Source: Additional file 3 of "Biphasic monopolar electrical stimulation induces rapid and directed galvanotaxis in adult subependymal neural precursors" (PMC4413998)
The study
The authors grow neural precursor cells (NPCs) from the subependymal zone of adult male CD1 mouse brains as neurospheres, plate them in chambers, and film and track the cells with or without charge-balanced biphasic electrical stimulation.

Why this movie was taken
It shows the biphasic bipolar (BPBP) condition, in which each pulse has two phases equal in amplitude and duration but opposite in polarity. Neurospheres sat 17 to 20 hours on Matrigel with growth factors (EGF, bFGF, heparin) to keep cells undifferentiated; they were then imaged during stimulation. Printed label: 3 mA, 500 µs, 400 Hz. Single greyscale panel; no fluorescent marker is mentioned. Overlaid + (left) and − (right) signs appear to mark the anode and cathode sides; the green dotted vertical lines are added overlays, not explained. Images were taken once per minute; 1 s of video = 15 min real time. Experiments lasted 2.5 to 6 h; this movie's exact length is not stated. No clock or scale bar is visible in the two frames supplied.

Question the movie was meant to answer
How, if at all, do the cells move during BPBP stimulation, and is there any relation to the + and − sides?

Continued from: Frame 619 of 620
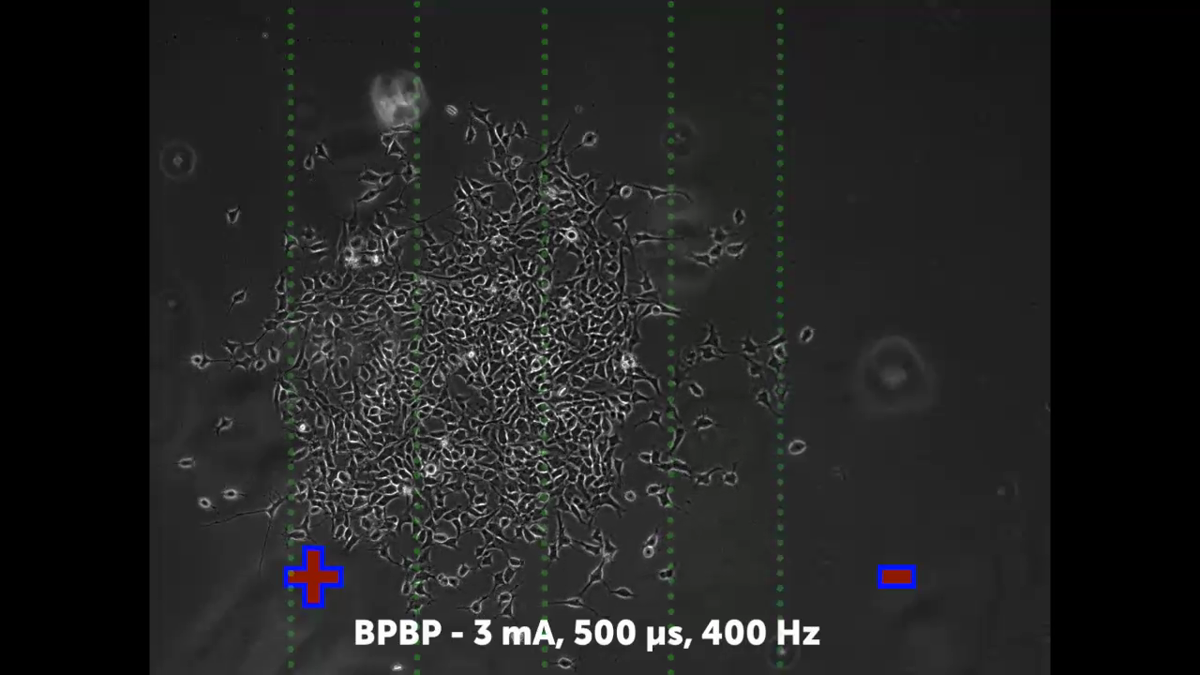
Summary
Neural precursor cells leave a flattened neurosphere by extending processes over Matrigel, gripping it, probably through integrins, and pulling the body forward. If the video plays at 30 frames per second, the movie covers about 5 h. At the start the sheet is compact, with mostly rounded loose cells. By about 1.6 h (frame 189) many marginal cells have spread or branched, and contacts form and break. Round cells give way to paired bodies repeatedly: from about 0.7 h (near frame 87), again at about 1.8, 2.6 and 3.6 h (frames 215–223, 301–331, 427–435), and most clearly at about 4.7 h (frames 557–563), when an isolated cell cleaves in about five minutes. Division is therefore very likely. From about 3.3 to 4.3 h (frames 401–511) several cathode-side cells advance, led by one persistent crawler that later stalls and reverses (frames 577–613). By about 5.2 h (frame 619) the margin is looser above, below and on both electrode sides, but the sheet has not moved as a whole. Gaps in it open and sometimes close, as expected when traction competes with weak adhesion.

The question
Largely answered: the precursors stay motile during BPBP stimulation but are not steered as a population. Across about 1,400 tracks, mean drift along the electrode axis is about 0.01 cell diameter per 20 minutes, not distinguishable from zero and no larger than drift across it; half of the moves are toward the cathode. Treated the same way, the study's BPMP movie gives about twenty times more drift, with 73% of moves cathode-ward, and its non-stimulated movie gives almost none. BPMP pulses are also charge-balanced but asymmetric [PMC6978916], so it is probably the symmetry of BPBP, not charge balance itself, that removes the cue.

One qualification remains. Loose cells move outward on all sides, but fastest on the cathode side (about 0.26 diameter per 20 minutes, against 0.10–0.15 above, below and on the anode side), and the outermost cell drifts nearly two diameters cathode-ward overall. Local crowding and empty substrate could explain this, and key cells reverse, but a weak bias among loose cells is not excluded by one movie.

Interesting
1. Interior cells change from rounded polygons to elongated shapes, and some on the upper anode-side flank form a curved, whorl-like pattern (frames 511, 619). Crowding may align neighbours, or attachment may simply be maturing. Confidence: moderate for the pattern, low for the cause. Test: measure orientation over time, with and without stimulation, and inhibit myosin.

2. One anode-side outlier carries long, branched processes for hours but travels little (frames 331, 511, 619). It may protrude without effective traction, or be starting to differentiate despite the growth factors. Confidence: moderate that it is one cell, low on its identity. Test: traction-force imaging, then nestin, GFAP and βIII-tubulin staining.

3. Several round cells pinch into pairs that re-spread (for example frames 557–613), while a few bright bodies persist for an hour or more without spreading (frames 473–577 in mid-sheet; 485–619 on the upper anode-side flank). Division and death may both occur. Confidence: high for division, low to moderate for death. Test: a live histone reporter with a caspase-3/7 sensor, compared with unstimulated cells.

